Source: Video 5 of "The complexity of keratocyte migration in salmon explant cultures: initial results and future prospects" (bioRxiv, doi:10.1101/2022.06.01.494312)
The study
The authors pluck scales from freshly killed farmed Atlantic salmon, stick them to glass-bottom dishes, and film the skin epithelial cells (mainly keratocytes) that come off the scales, both as sheets and as individual cells. The cultures are kept at 4 °C in a salt solution with antibiotics, without added nutrients, and imaged at room temperature 0-4 days after harvest.

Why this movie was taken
It belongs to the close-up series, a single field near a scale edge recorded every 5 s to follow individual cells and their interactions. The cells are untreated and unlabelled. Imaging is differential interference contrast (DIC), so the grey relief shows optical gradients, not a marker. There is one panel, a small crop. The paper leaves open whether the main object is one cell or a collection of cells. The printed clock runs from 0 to 750 s over 16 frames, about 50 s apart. Scale bar 20 µm (from the matching figure). The objective (10X or 20X) and exact culture age are not stated for this movie.

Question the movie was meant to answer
How do the shape and position of a cell away from the sheet change over several minutes, and how does it relate to its surroundings?

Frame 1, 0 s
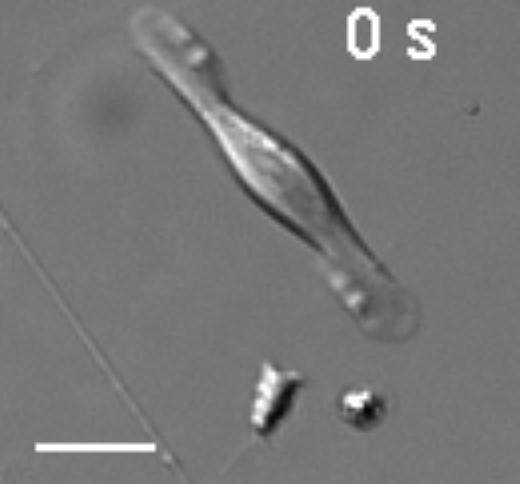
Salmon scales carry a thin epidermis whose keratocytes crawl out to close wounds, and plucking a scale sets off that response. In well-studied fish keratocytes, Arp2/3-driven actin polymerization pushes a broad lamellipodium forward, adhesions transmit force to the substrate, and myosin II contracts the rear and hauls the cell body along, giving a fan shape with one front. This movie asks how something that has left the sheet manages its shape and position without that standard geometry.

Here the object is a spindle about 70 µm long, with a thick middle that tapers to a thin, rounded, lamella-like pad at each end. The middle contains a faint oval, probably a nucleus, but no clear cell boundary, so one stretched cell or several joined cells remain possible. The smooth, inward-curving flanks next to the pads suggest tension between two adhesive ends, as if opposing fronts were pulling against each other. Small refractile bodies, perhaps vesicles or granules, sit near both pads. Neither end is clearly the leader, and a single frame cannot show whether either is protruding.

Nearby lie a compact angular body about 13 µm long, with a fine thread running from its far tip across the glass, and a rounded body about 8 µm across. Both are possibly cell remnants. A long straight filament of unknown origin lies farther off. The spindle touches none of them.

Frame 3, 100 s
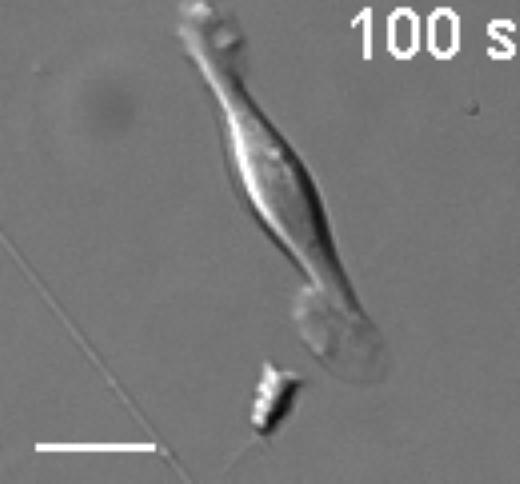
The spindle is pivoting: its two pads crawl sideways in opposite directions, so it turns clockwise by about 15° in 100 s while its middle barely moves. Each pad has travelled roughly 8–9 µm, about 5 µm/min. Each spreads a thin lobe from the flank facing the turn, clear at the upper end by 50 s and broadening at the lower end through 100 s. This suggests two actin-driven lamellae that share a body and push along offset lines, giving a torque rather than net travel. The thick middle probably follows passively, held taut between them. It could still be one cell with two fronts or joined cells.

The refractile bodies I called possible vesicles sit on these advancing flanks and change shape, so membrane ruffles now seem likelier for at least some.

The rounded body has left the field, probably drifting unattached. The angular one stays fixed, and the lower pad nears it without touching.

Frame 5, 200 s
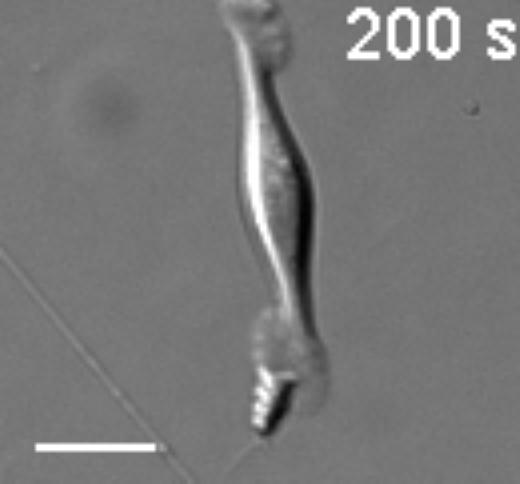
The spindle keeps pivoting clockwise, by another 15–17°, at an unchanged pace: both pads move about 8–9 µm in opposite directions (about 5 µm/min) while the thick middle stays put. Steady, matched speeds favour two lamellae working at once over one leader. The bulging middle now curves into a shallow S, as if the pads drag the necks round first and the body follows, which supports the passive role I proposed.

The lower pad also shows its trailing side. By 150 s its rear corner is drawn into a sharp point, and by 200 s that corner is rounded again, probably because an adhesion held, stretched and then released.

The same pad reaches the angular body by 150 s and by 200 s lies against or around its near end, with lamella on both sides. The body has not shifted measurably since 0 s, so it still holds to the glass and the touch has not yet displaced it; how firmly it is held cannot be told. Contact has not visibly stopped the pad. Whether the lamella passes over or under it cannot be judged here.

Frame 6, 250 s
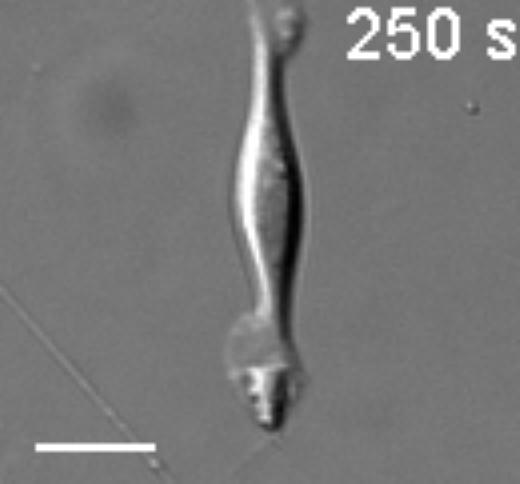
The spindle keeps pivoting clockwise at its earlier pace, by about 8° in 50 s, and the lower pad now appears to move the angular body. The pad's leading lobe broadens and advances about 4–5 µm while its trailing edge withdraws a similar distance, consistent with coupled lamellar protrusion and rear retraction. The body's near end has swung with the pad and its far tip slightly the other way, so it turns against the spindle's rotation and its hold on the glass is giving. A thread still runs from its far tip across the glass, which may help hold that end back. The pad is probably pulling or pushing the body, though a tilt in place could contribute.

The thick middle has lost most of its S-bend and shifted 1–2 µm the way the lower pad is going, as expected if it is a passive, elastic link catching up with its necks. The upper pad is largely out of view, but its remaining lobe looks rounder, perhaps a ruffle. The long filament has also shifted by several micrometres, so it is not fixed along its length; the cause is unclear.

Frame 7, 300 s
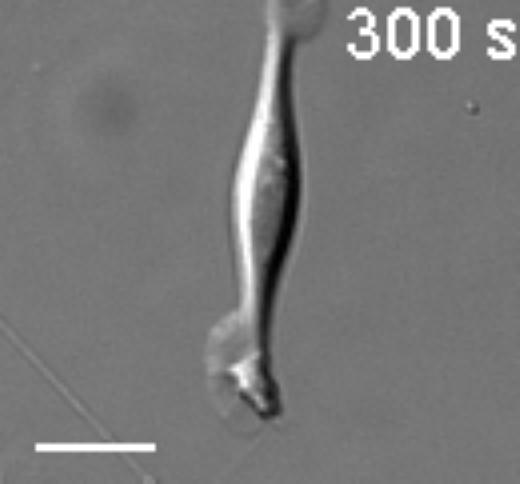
The spindle keeps pivoting clockwise, by roughly 8°, as its two lamellae go on advancing in opposite directions. The lower pad's front moves about 3 µm, while the thin lamella on its trailing side disappears and the neck swings over by a similar distance. Probably, rear adhesions release and contraction pulls that edge in. The thick middle shifts by only about 1 µm, as expected of a passive link.

The angular body is now both turned and moved: its far tip has drawn about 2–3 µm closer to the spindle, and a fainter thread still runs from that tip to the glass. A tilt in place is therefore less likely to explain everything, and pulling by the pad more likely. The leading lamella bulges past the body's forward side to below its far tip, so contact has not stopped protrusion.

The upper pad's rounded lobe is now a broad, thin sheet reaching about 4 µm farther, consistent with a ruffle settling or a lamella spreading. The long filament has moved several micrometres again, without touching the spindle.

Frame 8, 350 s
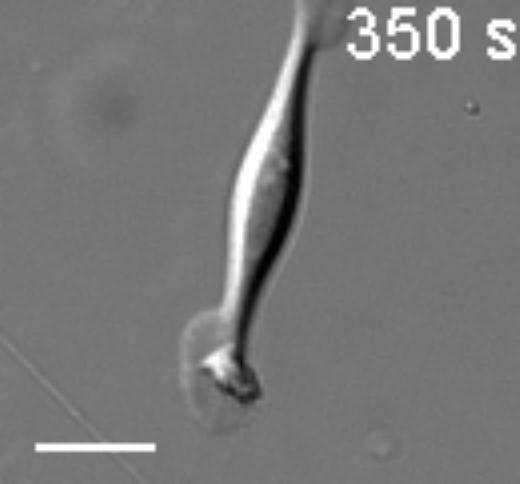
The spindle keeps pivoting clockwise, by about 8–9° in 50 s at an unchanged pace, and its lower pad now carries the angular body along. Both ends of the body move about 4–5 µm with the pad, matching its front's advance of 4–5 µm, and the body also turns further against the spindle's rotation. The thread from its far tip can no longer be followed where it lay. The body's hold on the glass has therefore probably given way, leaving it as cargo attached to the pad; whether it sits on or under the lamella is still unclear.

The lamella spreads as a smooth, continuous crescent from the neck to past the body, with the body toward its rear. This resembles a small keratocyte front, probably driven by branched actin growth, and the load has not visibly slowed it.

The upper neck swings about 4 µm the opposite way, while the granules in the thick middle barely move. The S-bend returns, consistent with the pads pulling the necks round before the stiffer middle follows.

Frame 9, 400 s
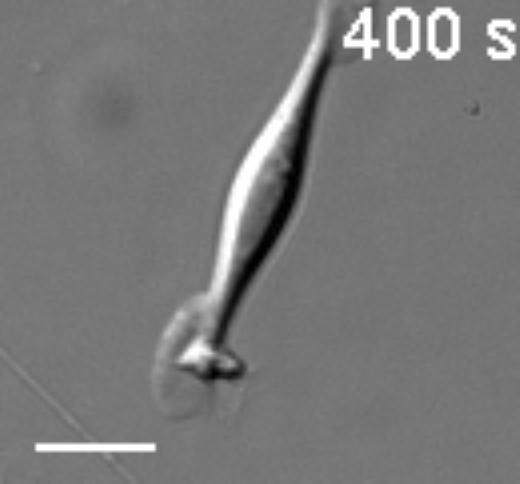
The spindle keeps pivoting clockwise, by about 8° in 50 s, with its lower lamella still carrying the angular body. The front advances about 4.5 µm and both ends of the body travel about 4 µm, so the load still does not slow it. The body keeps turning against the spindle's rotation, by another 20–25°, its far end swinging up behind the front until it trails along the direction of travel. The cargo is therefore not rigidly fixed: it is probably held mainly near its forward end, while its trailing end feels drag or lamellar pulling.

The lamella changes too. Its leading rim looks thicker, with a trough behind it, perhaps a ruffle forming. Its lower margin has drawn in about 2–3 µm and is split by a faint crease below the body, suggesting a fold or uneven retraction.

The upper neck swings about 3–4 µm the opposite way, while granules in the middle stay near the pivot and the S-bend persists.

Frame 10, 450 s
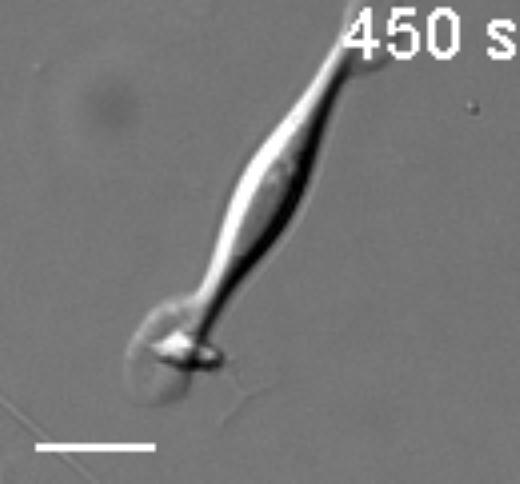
The lower lamella now lets go behind itself while still advancing. The thin lobe behind the crease has gone, and the pad ends in a clean edge under the angular body. Fine, branched threads remain on the glass behind it, converging toward the body's trailing end. They are probably retraction fibres, membrane drawn out between the withdrawing edge and adhesions that have not yet released. This favours uneven retraction over a fold at the crease. Strands adhering to the body itself are also possible, and would fit the drag I inferred on its trailing end.

The front gains about 4–5 µm and the body travels about 4 µm with it, now with little turning, so its trailing position looks fairly stable.

The spindle pivots another 7° or so clockwise. The upper neck swings about 3–4 µm the opposite way, its lobe bulging farther out on the advancing flank, while granules near the pivot hardly move. Matched pads still explain rotation without net travel.

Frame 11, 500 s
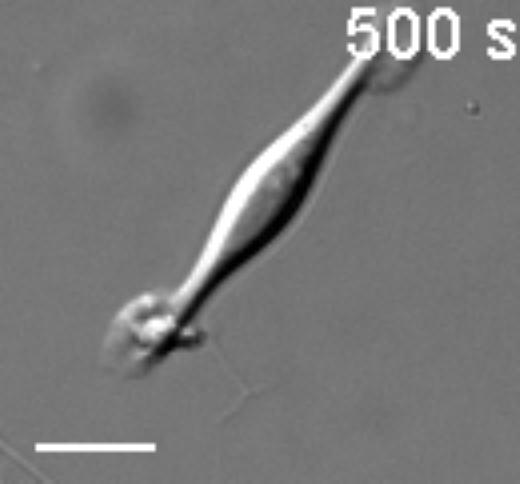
The lower pad keeps crawling but now folds up as it goes, while a tether stretches behind it. Its front gains about 3–4 µm and its lower margin withdraws 4–5 µm, so the lamella shortens from a smooth crescent into a compact pad with thick ridges around a hollow next to the angular body. This is probably ruffling, with some lamella lifting off the glass where adhesion is weak, though contraction against the load could also buckle it.

The thread's branch point stays put on the glass while its stem roughly doubles to about 10 µm and straightens toward the body's trailing end. This supports an adherent tether under tension, either a retraction fibre or a strand on the body itself. The body still travels 4–5 µm, so the tether does not stop it.

The spindle pivots another 9° or so clockwise. The upper neck swings 3–4 µm and its lobe advances similarly, while the granules stay near the pivot. The ruffled pad therefore still matches its partner.

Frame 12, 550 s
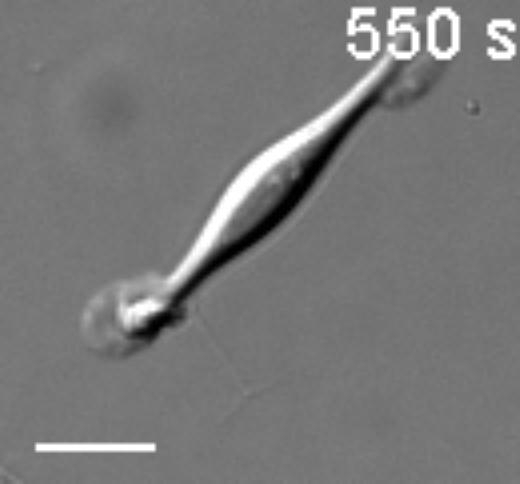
The lower pad spreads again after its folded phase, which supports transient ruffling over a lasting collapse under load. A thin, rounded sheet with a distinct rim now extends ahead of the neck, and the thick ridges have gathered into a compact mass beside the angular body. Probably, renewed actin-driven protrusion flattened the front while ruffled membrane moved rearward, though folds and body are hard to separate here. The front advances about 4 µm and the lower margin withdraws similarly, so protrusion and retraction stay coupled.

The body's trailing end moves another 4–5 µm and projects less beyond the neck. Behind it, the tether lengthens from about 10 to 16 µm, straight and fainter, while its branch point stays fixed. This fits a thread being drawn out under tension, too weak to hold the pad back.

The spindle pivots about 7–8° further clockwise. Its upper lobe advances 4–5 µm the opposite way, its surface now more textured, while the granules near the pivot hold their position.

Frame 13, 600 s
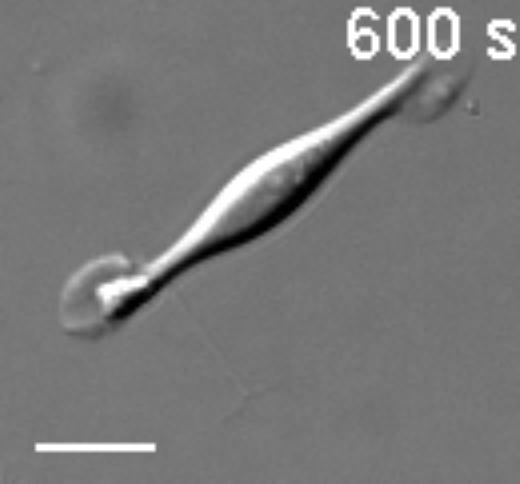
The lower pad completes its recovery from ruffling: a smooth, thin crescent with a sharp rim now curves around the end of the neck, and the ridges ahead of the compact mass have largely gone. The front advances about 4 µm and the lower margin withdraws about as far, so renewed spreading is probably driven by actin assembly while the rear continues to release. The angular body no longer projects behind the neck but lies in line with its tip, so it has either swung round or been tucked against the neck.

The tether lengthens again, from about 16 to 21 µm, with its branch point fixed. It now points to where the neck and body meet, so it could be anchored to the spindle itself, which keeps the retraction-fibre reading open.

The spindle pivots another 8–9° clockwise. Its upper lobe advances 4–5 µm the opposite way and nearly reaches a small particle. The thick middle stays near the pivot, still S-bent, with granules now visible farther toward the upper neck, though changing focus could reveal them.

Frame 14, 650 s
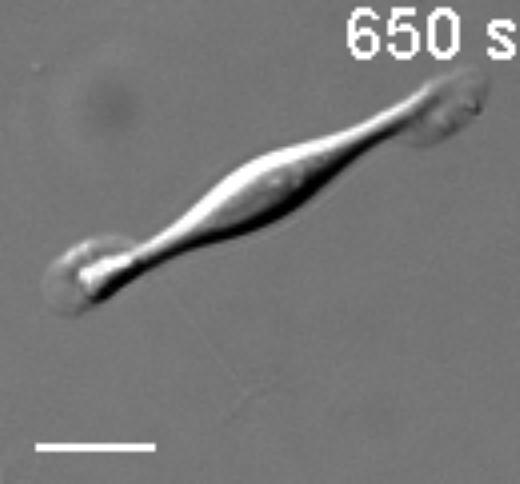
The spindle keeps pivoting clockwise, by about 8–9° in 50 s, with both lamellae spread broadly at once. The lower crescent advances about 4 µm and fills the notch that separated it from the neck, while its lower margin withdraws 4–5 µm and the compact mass travels with it. The rim is less sharp, with small ridges just behind it, so mild ruffling has probably resumed during protrusion.

The upper pad, now almost fully visible, is a thin oval sheet around its neck. Its advancing edge gains about 4 µm and it reaches the small particle, which barely moves, so there is no sign yet that it is being picked up as the angular body was.

The tether is very faint and reaches about 24 µm, its branches still fixed on the glass. It now points to the neck, short of the angular body, favouring a retraction fibre over a strand on that body, although it could pass beneath the neck.

The granules still mark the pivot.

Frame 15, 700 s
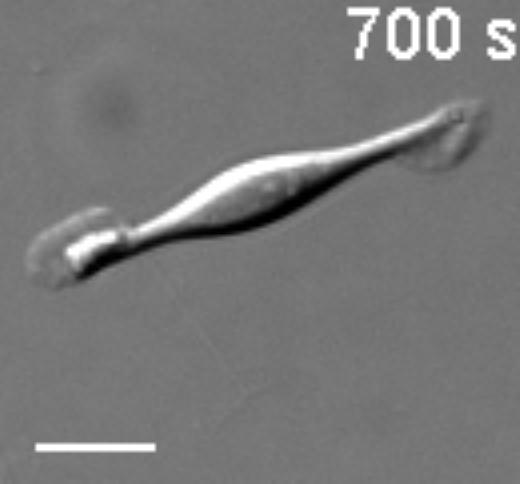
The spindle keeps pivoting clockwise, by about 8° in 50 s, with both lamellae still working at once. The lower crescent advances 4–5 µm and its trailing margin withdraws about as far. The compact mass rides along, and a narrow furrow now separates it from the neck. This favours a distinct body, probably the angular one still carried as cargo, over simply thickened membrane, although a pinch in the neck could look similar.

The upper sheet also gains about 4 µm on its forward side while its opposite margin draws in toward the neck, and a ridge along the outer part of the sheet suggests ruffling. The small particle at its rim is gone, and a similar one sits about 4 µm inward, at the neck tip. If it is the same particle, the lamella has now probably swept it inward. In other cells, objects bound near a lamellipodium's edge are carried toward the nucleus with the actin flow [PMC5299216], so rearward surface or actin flow is a plausible cause.

The tether's branches stay put, but its stem is too faint near the neck to show whether it remains attached.

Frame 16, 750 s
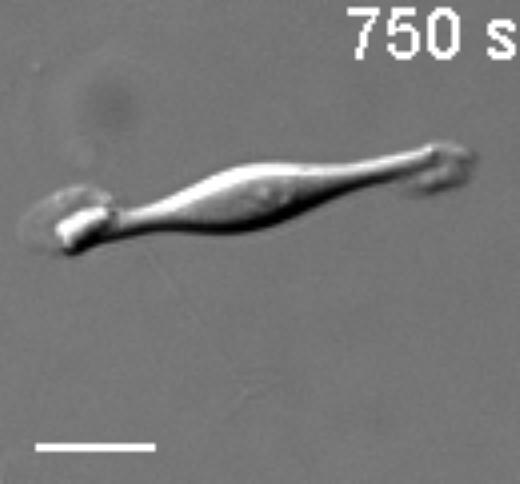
The spindle pivots another 8–9° clockwise, and this time the upper lamella folds while its partner spreads. The upper front gains about 4 µm but its trailing side and neck tip move 6–7 µm, so the sheet narrows and breaks into ridges. This resembles the lower pad's earlier ruffling, so each end probably runs its own protrusion and retraction cycle. The swept-in particle can no longer be told from the folds.

The lower lamella advances about 4 µm, and the compact mass keeps pace. The furrow persists and the mass now sits at an angle to the neck, strengthening the case for carried cargo.

The tether's stem is traceable almost to the inner neck, well away from the cargo, which favours a retraction fibre, though final contact is unclear.

The granules shift only 1–2 µm. Over 750 s the turning totals roughly 120° with little net travel, as expected of two opposed fronts. Whether they belong to one cell or several remains unresolved.

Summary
Two opposed lamellae turn a spindle about 70 µm long almost on the spot. From 0 to 750 s, the pads crawl sideways in opposite directions at about 5 µm/min, rotating it clockwise by roughly 120° at a nearly constant 8° per 50 s while its thick middle shifts only a few micrometres. The pads probably use actin-driven protrusion and rear release, pulling the necks round before the stiffer middle; the recurrent S-bend fits this. The lower pad meets an angular body by 150 s, starts to move it by 250 s and carries it from 350 s, without slowing; the body turns against the rotation until it trails behind the front. That pad folds at 500 s and spreads again by 600 s; the upper pad folds at 750 s.

Two threads need separating. One runs from the angular body across the glass from 0 s, before contact, and is still there at 300 s but cannot be followed at its old place afterwards. The branched tether of 450–750 s appears on glass that was bare before the pad arrived, with one arm along the margin of the lobe that withdrew. It is therefore more likely a retraction fibre than the old thread, although an old thread dragged to a new place is not excluded.

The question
The movie answers this partly. Position and orientation are clear: 0, 250, 450, 600 and 750 s show steady rotation with little net travel. The overall spindle persists, while pad shape changes within 50–100 s through spreading, folding and retraction. The surroundings alter the relationship without stopping it: the lower pad captures and carries the angular body (150–350 s), and the upper pad reaches a small particle by 650 s and perhaps takes it in by 700 s. The field shows no interaction with the cell sheet, and the upper pad is partly out of view for much of the movie. Nuclei and boundaries cannot be resolved well enough to distinguish one cell from several.

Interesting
1. Opposed fronts coexist for 750 s without either becoming leader. The ends may be mechanically linked yet locally controlled. Rotation is certain; that control is a guess. A solitary cell in the same study's Video 4 also folds and respreads its lamella, with no visible load, so folding need not come from the cargo. Nuclear, membrane and F-actin labels would show cell number and both fronts, and cutting one neck by laser would test whether the other pad then travels alone.

2. The lower pad carries a body about 13 µm long without measurable slowing, which could reflect debris clearance during wound healing. Salmon keratocytes are reported to engulf plastic particles up to 10 µm [PMC12462119], so this body lies near or above the tested sizes. Transport is well supported; uptake is not. A membrane dye with 3D imaging, plus beads of different sizes and coatings, could separate surface carriage from engulfment and measure load effects.

3. The tether keeps its branches fixed on the glass while its stem lengthens to nearly 30 µm, and its contact with the spindle shifts from the cargo to the neck. It is probably drawn-out membrane, but mucus or matrix is possible, and its force is unknown. Salmon keratocytes also form thin actin-based nanotubes that can snap [PMC13247071], though those link cells and hang above the substrate. Membrane, F-actin and lectin staining, then cutting the thread while tracking recoil, would test this.

